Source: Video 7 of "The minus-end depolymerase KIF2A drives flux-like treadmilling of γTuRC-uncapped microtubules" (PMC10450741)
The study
The authors mix purified proteins found at spindle poles on passivated glass and use TIRF microscopy to ask how they together affect microtubule nucleation and the behaviour of the two microtubule ends. There are no cells in the movie.

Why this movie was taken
It belongs to the experiments combining a kinesin-13 (KIF2A) with a microtubule-severing enzyme (spastin). Human γTuRC, a complex that nucleates microtubules, is fixed to the glass. The mix contains 11 µM tubulin (pig brain, a fraction Cy5-labelled; magenta), 20 nM mScarlet-KIF2A (cyan) and 100 nM unlabelled spastin, which is not visible. Microtubules carrying KIF2A look cyan to whitish. Yellow arrowheads point to microtubule minus ends. The strip appears to show two microtubule regions side by side; whether these are separate crops is not stated. The printed clock (min:s) runs from 00:00 to 20:00, about 2 s per file frame, though only about half the frames are distinct. Scale bar 2 µm.

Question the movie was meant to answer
How do γTuRC-nucleated microtubules and their two ends behave over time when KIF2A and spastin are both present?

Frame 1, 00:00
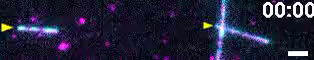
Purified γTuRC fixed to the glass templates microtubules from αβ-tubulin. It normally caps the minus end, holding it at the nucleation site, while the free plus end grows by adding GTP-tubulin and can switch to shortening after GTP hydrolysis. The other two proteins attack the polymer differently. Kinesin-13s such as KIF2A use ATP to peel tubulin off microtubule ends, and in other work KIF2A favours exposed minus ends. Spastin pulls tubulin out of the lattice, which can cut a microtubule, and a cut would leave a new plus end and a new minus end without a γTuRC cap. The experiment asks whether severing frees minus ends for KIF2A to shorten while plus ends keep growing.

Polymer is already present at clock zero, so nucleation came earlier. One marked microtubule is about 4 µm long; the other, about 5.5 µm, crosses a longer one that runs out of view near its minus end. KIF2A decorates all three along their lengths, more strongly relative to tubulin on the shorter one, so it is bound to lattice as well as any ends. The tubulin-only spots are probably tubulin stuck to the glass. A still cannot show whether the marked minus ends are still capped, or whether spastin has already cut these microtubules.

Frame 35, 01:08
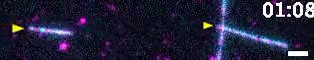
Both marked microtubules keep growing at their plus ends, so tubulin addition outpaces KIF2A and spastin there even though KIF2A coats the lattice. The shorter one adds about 1.4 µm and the longer about 1.8 µm, or roughly 1.2 and 1.6 µm/min.

Their minus ends now differ. The longer microtubule's stays in place, as expected for one still capped and anchored by γTuRC. The shorter one's also holds until 01:00, then recedes about 0.3 µm by 01:04 and 1.1 µm by 01:08, while its plus end moves only about 0.2 µm. The filament is therefore losing polymer rather than sliding. It also tilts slightly, which hints that it came off its anchor.

This loss, roughly 8 µm/min, is progressive, and no gap or separate stub appears, so disassembly from a newly exposed minus end fits better than a single cut that drops a piece. In other work, bare minus ends made by severing stay stable over a wide range of tubulin concentrations (PMC13229199), so losing the γTuRC cap would probably not be enough and KIF2A is the likely driver. Whether γTuRC let go or spastin cut right beside it is not resolved.

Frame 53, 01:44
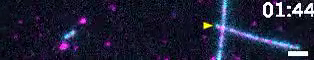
The shorter microtubule is now losing tubulin very rapidly from its minus end. That end recedes at about 11 µm/min until 01:20 while the plus end gains about half a micrometre, stalls until 01:28, then gives way again. The plus end makes no net advance after 01:20. The filament thus shrinks from about 4.4 to 1.3 µm by 01:36.

KIF2A is probably acting at a minus end no longer protected by γTuRC, but the bursts are several times faster than minus-end loss in a companion movie with KIF2A and no spastin, where marked ends retreat at about 0.3–2 µm/min. Damaged lattice or small spastin cuts may therefore be helping, though neither is seen. The filament tilts by some 20° and then pivots to the opposite slope between 01:32 and 01:36, so it has lost its anchor; its free end may also swing out of the shallow illumination, which would exaggerate the shortening. The remnant shows no clear shortening by 01:44, when the minus end is no longer marked.

The longer microtubule is the useful contrast: in the same mix, its minus end stays put, consistent with a γTuRC cap, while its plus end adds about 1.2 µm. KIF2A lattice binding alone therefore does not trigger disassembly.

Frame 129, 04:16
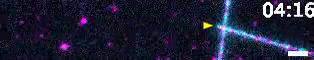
The shorter microtubule is now gone: its 1.3 µm remnant, unchanged from 01:36 to 01:44, disappears within the next 4 s. Disassembly that fast would need about 20 µm/min, well above the earlier minus-end rate. Because the remnant was already pivoting freely, it may instead have drifted off the glass, and a plus-end collapse of the last GDP-lattice is also possible. No microtubule regrows there by 04:16. In other work γTuRC nucleates inefficiently compared with elongation (PMC7280788), so over two minutes of silence does not show that the complex has gone or failed.

The longer microtubule keeps its minus end in place throughout, still consistent with a γTuRC cap resisting KIF2A. Its plus end grows on and passes out of view by about 02:30. Later growth or shortening beyond the edge cannot be judged.

KIF2A stays along both remaining lattices, and no gap opens in either; in a companion movie with the same proteins, a completed cut shows as a clear gap between two new ends. Spastin may be removing tubulin at sites too small to resolve. This strengthens the view that losing minus-end protection, rather than KIF2A lattice binding, commits a filament to disassembly.

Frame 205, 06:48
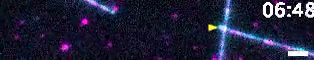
A new microtubule is growing into the area emptied by the shorter one. Its leading end appears at the edge by about 05:20 and advances steadily to about 3.3 µm by 06:48, or roughly 2 µm/min. A tubulin-rich stretch near the edge, absent before the filament arrived, stays still while the tip moves on, so the filament is elongating rather than sliding and this is probably a plus end. Tubulin addition again outpaces KIF2A on its lattice. Because it enters from elsewhere, it is not evidence of renucleation at the old γTuRC site.

The longer marked microtubule's minus end still holds just beyond the crossing at 06:48, so a γTuRC cap remains the likely explanation. Its plus end, however, briefly collapses: between 05:40 and 05:44 it drops back at least 1 µm from the view's edge, waits there for about 20 s, then regrows to the edge by 06:16. This is a catastrophe with quick rescue, so the plus end switches state while the minus end stays fixed.

Tubulin also becomes enriched at one place along this older lattice, clearly by about 06:00. It could be spastin removing subunits that fresh tubulin replaces, but tubulin landing on the glass beneath would look the same. No severing gap appears.

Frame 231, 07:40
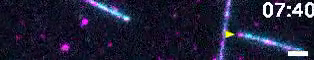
The longer microtubule now loses tubulin from its minus end too. The end still held at 06:48, begins to recede by 06:56, and by 07:40 has moved past the crossing and about 2 µm along the filament, fairly steadily at roughly 2.5 µm/min. A tubulin-rich patch farther along the same lattice stays put, which supports end disassembly over sliding. KIF2A is probably removing subunits from a minus end that has lost its γTuRC cap; the rate is close to the faster minus-end retreats in the companion movie with KIF2A and no spastin. The retreating tip is tubulin-rich without an obvious KIF2A peak, so few motors may suffice. Release from γTuRC or a spastin cut near it could have exposed the end, but neither is resolved.

This loss is about four times slower than the bursts on the shorter microtubule. At 07:40 the far end also stops short of the view's edge, suggesting a new plus-end shortening.

The newer microtubule advances another 1.6 µm, and the crossing one stays intact despite its KIF2A.

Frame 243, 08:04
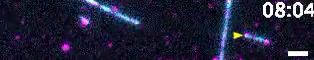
The longer microtubule is now disassembling from both ends. Its plus end has undergone catastrophe: it recedes about 3 µm between 07:40 and 07:56, roughly 11 µm/min. This confirms that the shortening suspected at 07:40 was real. Its minus end loses only about 0.7 µm by 08:04, a little under 2 µm/min. Because the two ends approach each other, polymer is being lost and sliding cannot account for it; about 2.6 µm remains.

Loss of the stabilising GTP-tubulin cap would explain the fast plus-end shrinkage. KIF2A may have promoted this, or a spastin cut beyond view may have exposed GDP-lattice, but neither is resolved. The minus end's slower, steady loss still fits KIF2A removing subunits. After 07:56, plus-end shrinkage slows to about 4 µm/min near the tubulin-rich patch, possibly because the lattice there is more stable or stuck to the glass.

The newer microtubule meanwhile adds about 0.8 µm, so the same mix still supports growth. KIF2A also accumulates beside a stuck tubulin spot, perhaps marking a short new filament or just an aggregate.

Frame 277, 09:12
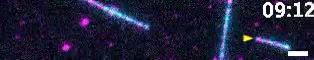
The longer marked microtubule has been rescued and now treadmills: tubulin adds at its plus end while its minus end keeps shortening. Growth resumes by 08:12 from the tubulin-rich patch where shrinkage had slowed, then the plus end adds about 2 µm by 09:12 (2 µm/min). The minus end loses about 1.1 µm, roughly 1 µm/min, less than half its first rate. The patch stays put until about 08:48 while both ends move past it, which argues against sliding. Net length rises from about 2.6 to 3.5 µm.

The plus end has probably regained a GTP-tubulin cap. In other work, spastin promotes rescue by leaving lattice sites refilled with GTP-tubulin (PMC13229199). This patch brightened within lattice that had been laid down minutes earlier, as a repair site would, but tubulin on the glass is not excluded. KIF2A's likely activity at the minus end evidently does not prevent plus-end growth.

The newer microtubule slows, gaining about 1.2 µm, mostly before 08:40. The KIF2A beside the stuck tubulin spot briefly elongates to about 1.5 µm, longest near 08:32, then vanishes by 08:48, favouring a short-lived filament over an aggregate.

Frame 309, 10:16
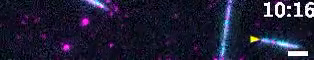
The newer microtubule has undergone catastrophe: its tip advances about 0.8 µm by 09:52, then shrinks about 5 µm by 10:16, averaging at least 13 µm/min. Growth followed by such rapid shrinkage supports my earlier guess that this is a plus end. The likely cause is loss of its GTP-tubulin cap, exposing unstable GDP-lattice, perhaps hastened by KIF2A. A spastin cut could have exposed that lattice, but no cut or fragment is resolved, and shortening continues between 10:08 and 10:16, so a single lost piece cannot explain it all.

The longer marked microtubule still appears to treadmill. Its plus end gains about 1 µm while its minus end recedes roughly 0.5 µm, slower than before, so the filament lengthens to nearly 4 µm. It also swivels slightly, suggesting loose attachment; without a fixed lattice landmark, a little sliding could contribute to both end movements.

The crossing microtubule remains intact despite its KIF2A. In one shared mix, then, plus ends grow and collapse independently, pointing to stochastic catastrophe at individual ends.

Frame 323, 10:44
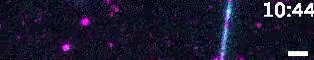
The longer marked microtubule has undergone another plus-end catastrophe, and this time it is not rescued. It stays about 4 µm long until 10:24, loses about 0.5 µm from its plus end by 10:28 and a further 2 µm by 10:32, reaching about 30 µm/min, while its minus end barely moves. The remaining 1.7 µm is gone by 10:36. The plus end has probably lost its GTP-tubulin cap, leaving GDP-lattice to peel apart far faster than KIF2A was shortening the minus end. The last remnant disappears at a similar pace, so continued collapse explains it well, although detachment or an unresolved spastin cut remains possible. Minus-end loss had already left the filament short, so a single catastrophe could erase it.

The newer microtubule keeps shrinking at roughly 14 µm/min until it leaves view by 10:28; its later fate is unknown. The crossing microtubule remains continuous with KIF2A along it, so the loss of its neighbours reflects events on individual filaments rather than a general collapse of polymer.

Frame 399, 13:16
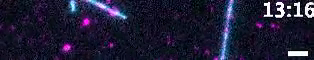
Microtubule growth has resumed in the emptied area. A KIF2A-coated filament appears at the edge by 11:24 and extends about 3.5 µm by 13:16, close to 2 µm/min. It follows the same path as the newer microtubule and grows at the same rate, so it may be that filament rescued beyond view, or a different one. Its advance fits a plus end adding GTP-tubulin faster than KIF2A removes it, even with KIF2A at the tip at 13:16. A tubulin-rich stretch present by 12:04, where the glass was bare before the filament came, stays still as the tip moves on, so this is elongation rather than sliding. A second short filament, rich in KIF2A relative to tubulin, reaches about 1 µm into view between 12:48 and 13:16; its polarity is unknown.

The growing tip also passes tubulin already stuck to the glass, which then looks like a tubulin-rich lattice patch. The stationary patch on the lost longer microtubule could likewise have been on the glass, so it is weak evidence on its own.

The crossing microtubule stays continuous despite KIF2A and spastin. Neither lost marked microtubule visibly regrows from its original site, so any γTuRC left there has not detectably renucleated.

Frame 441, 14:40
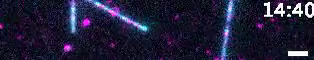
Two microtubules now grow side by side into the emptied area, so tubulin addition again outpaces KIF2A and spastin at both leading ends. The longer filament gains about 2.3 µm at roughly 1.7 µm/min. KIF2A enrichment at its tip comes and goes, stronger at 13:28 and 14:40 and weaker in between, without stopping growth; too few motors may engage the end productively, or growth simply exceeds removal. A tubulin-rich spot that appears within newly added lattice by 14:12 barely moves while the tip advances, favouring plus-end growth over sliding.

The second filament extends about 2.2 µm overall, and this similar rate suggests its leading end is also a plus end. It grows near 2 µm/min until 14:00, makes no net gain until 14:24, perhaps losing about 0.3 µm first, then resumes. This may be a pause or a tiny catastrophe with rescue, but it is close to the resolution limit.

The crossing microtubule stays continuous, with no completed spastin cut visible. Both growing filaments' minus ends are out of view, so their protection cannot be judged.

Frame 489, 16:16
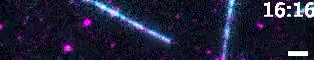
The second filament has been lost within 16 s after growing normally for a minute. Its leading end adds about 2 µm by 15:44 (1.9 µm/min) and makes no net gain by 16:00. It then peels back step by step, about 1.8 µm by 16:04 and about 5 µm, out of view, by 16:16, averaging about 19 µm/min. Progressive retreat from the tip means end disassembly: catastrophe is most likely, the end having lost its GTP-tubulin cap so that GDP-lattice came apart. It also shows that the leading end is a plus end in all likelihood. The filament tilted while growing, suggesting loose attachment, but detachment of the whole filament would not shorten it from the tip. A spastin cut could have started the collapse, though none is resolved.

The longer filament adds about 2.8 µm at an average 1.7 µm/min. Its KIF2A tip enrichment fades by 15:12 without changing its rate, and the second filament shows no strong KIF2A tip peak at 16:00, just before its loss. Visible tip enrichment therefore does not predict collapse here.

The crossing microtubule stays continuous. KIF2A signal at the edge beside the clock from 15:44 may be another filament entering.

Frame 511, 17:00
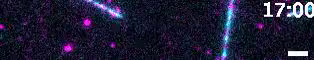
The longer filament has now undergone catastrophe too. Its leading end adds about 0.5 µm by 16:32, close to its usual rate, gains almost nothing until 16:44, and has lost about 0.5 µm by 16:48. Over the next 12 s it loses about 5.5 µm more, well above 20 µm/min. The stall of roughly 10 s may mark erosion of the GTP-tubulin cap before the GDP-lattice peels apart, and this shrinkage confirms that the end is dynamic and almost certainly a plus end.

KIF2A is slightly enriched at the tip at 16:32, but the tip looks tubulin-rich at 16:40 and 16:48, so collapse again comes without a visible KIF2A peak; a few motors could still have helped remove the cap. Retreat continues after 16:52, and no detached fragment appears, so one spastin cut cannot explain the whole loss, though a cut could have started it.

At 17:00 the end lies near the stuck tubulin spot, but whether it stops there is not yet known. The crossing microtubule remains continuous.

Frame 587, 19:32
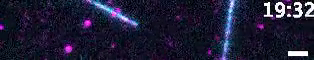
The longer filament has been rescued and is growing again. Its plus end slows briefly near the stuck tubulin at about 17:08 but shrinks past it, so that obstacle did not stop it; at its shortest, 17:16, it is about 3 µm shorter than at 17:00. Growth resumes by 17:20 and adds about 4.7 µm by 19:32, at roughly 2.4 µm/min until 18:40 and 1.4 µm/min afterwards. A new GTP-tubulin cap has probably formed. Spastin-induced lattice repair could have favoured this, as in other work, but no repair site is visible here.

Two tubulin spots remain after the lattice withdraws and regrowth passes them again, so they sit on the glass. The spot I noted at 14:12 lay farther out and vanished with the lattice, so it was part of the polymer; its stillness supports plus-end growth rather than sliding.

The KIF2A signal beside the clock proves to be a filament: it grows until 17:52, still reaches there at 17:56, then retreats from its tip until it is almost gone by 18:04. That progressive loss of about 4 µm points to catastrophe rather than detachment, though a cut could have started it.

The crossing microtubule stays continuous, again showing that KIF2A coating and spastin exposure need not destroy a lattice.

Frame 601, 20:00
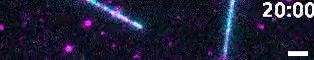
The rescued microtubule is still growing as the movie ends: its plus end adds about 0.6 µm in 28 s, roughly 1.2 µm/min. This continues the slower growth seen since about 18:40, about half the rate just after rescue. Its GTP-tubulin cap probably still holds. Plus-end growth also varied in other filaments, so the slower phase does not predict collapse. KIF2A coats the lattice up to the tip without stopping tubulin addition.

The crossing microtubule stays continuous, although both its ends lie out of view, so its survival says little about end stability. Neither lost marked microtubule has visibly regrown from its original site.

Overall, both marked minus ends held at first and then shortened, as expected if γTuRC protection was lost and KIF2A removed subunits, while plus ends went on growing, collapsing and sometimes being rescued. No spastin cut was resolved, so whether severing exposed those minus ends remains inference.

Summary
Microtubule length here reflects three opposing processes: tubulin addition at plus ends, γTuRC protection of minus ends, and tubulin removal by KIF2A and possibly spastin. Both marked microtubules first grow at their plus ends while their minus ends hold. The shorter one loses minus-end polymer from just after 01:00 in bursts of about 11 µm/min, pivots, and its last 1.3 µm vanishes at 01:44–01:48. The longer one's minus end holds until about 06:52, then retreats at about 2.5 µm/min, later 1 and 0.5 µm/min. Its plus end collapses briefly at 05:44 and recovers, undergoes catastrophe again at 07:40, is rescued by 08:12, and grows while the minus end keeps shortening, so the filament treadmills. A last plus-end catastrophe after 10:24 erases it by 10:36. Other filaments enter the emptied area, grow near 2 µm/min and collapse from about 10:00, 16:00 and 16:48 at about 15 to over 20 µm/min; one is rescued at 17:16–17:20 and still growing at 20:00. The crossing microtubule stays continuous despite its KIF2A coat. Loss of γTuRC protection probably let KIF2A shorten the minus ends, while loss of GTP-tubulin caps probably caused the plus-end collapses.

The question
The movie answers partly. It clearly shows the two ends behaving differently: marked minus ends are stable for a time, then shorten without visible regrowth, while plus ends grow, collapse and can be rescued. Compare 00:00 and 06:48, where the longer microtubule's minus end holds, with 10:16, where it has retreated about 4 µm while the plus end has regrown; 08:16–10:16 shows treadmilling. Companion movies help: with KIF2A but no spastin, a minus end released from γTuRC retreats only about 0.1–0.2 µm/min and others, at a higher tubulin concentration, about 0.3–2 µm/min; with both proteins, a completed cut appears as a gap whose new minus end recedes at under 1 µm/min. Spastin's contribution here remains unclear: it is unlabelled, no cut is resolved, and this movie has no control within it. γTuRC is also invisible, so release cannot be distinguished from a cut beside it. Only two marked minus ends are followed.

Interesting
1. Minus-end loss varies from bursts of about 11 µm/min on one microtubule to 2.5, then about 1 and 0.5 µm/min on the other. The slower rates overlap those with KIF2A and no spastin; the bursts exceed them several-fold. Spastin-damaged lattice, KIF2A number at the end, or a loose end swinging out of the illuminated layer could explain this. The difference is clear but rests on two filaments; the cause is a guess. Test: measure many minus ends with and without spastin across KIF2A doses, on well-anchored filaments.

2. Rescue by 08:12 starts where shrinkage had slowed, at a tubulin-rich patch that brightened within lattice several minutes old. It could be lattice repaired after spastin damage, since spastin-made GTP-tubulin islands promote rescue in other work (PMC13229199), or tubulin stuck to the glass. Confidence is low, with one event. Test: add tubulin of a second colour and ask whether rescues occur at its incorporation sites, with and without active spastin.

3. Neither marked microtubule visibly regrows from its original site. γTuRC may have left, become inactive, or been waiting: in other work nucleation by γTuRC is inefficient (PMC7280788). The absence is fairly certain, the reason unknown. Test: label γTuRC and follow its retention and renucleation after microtubule loss.

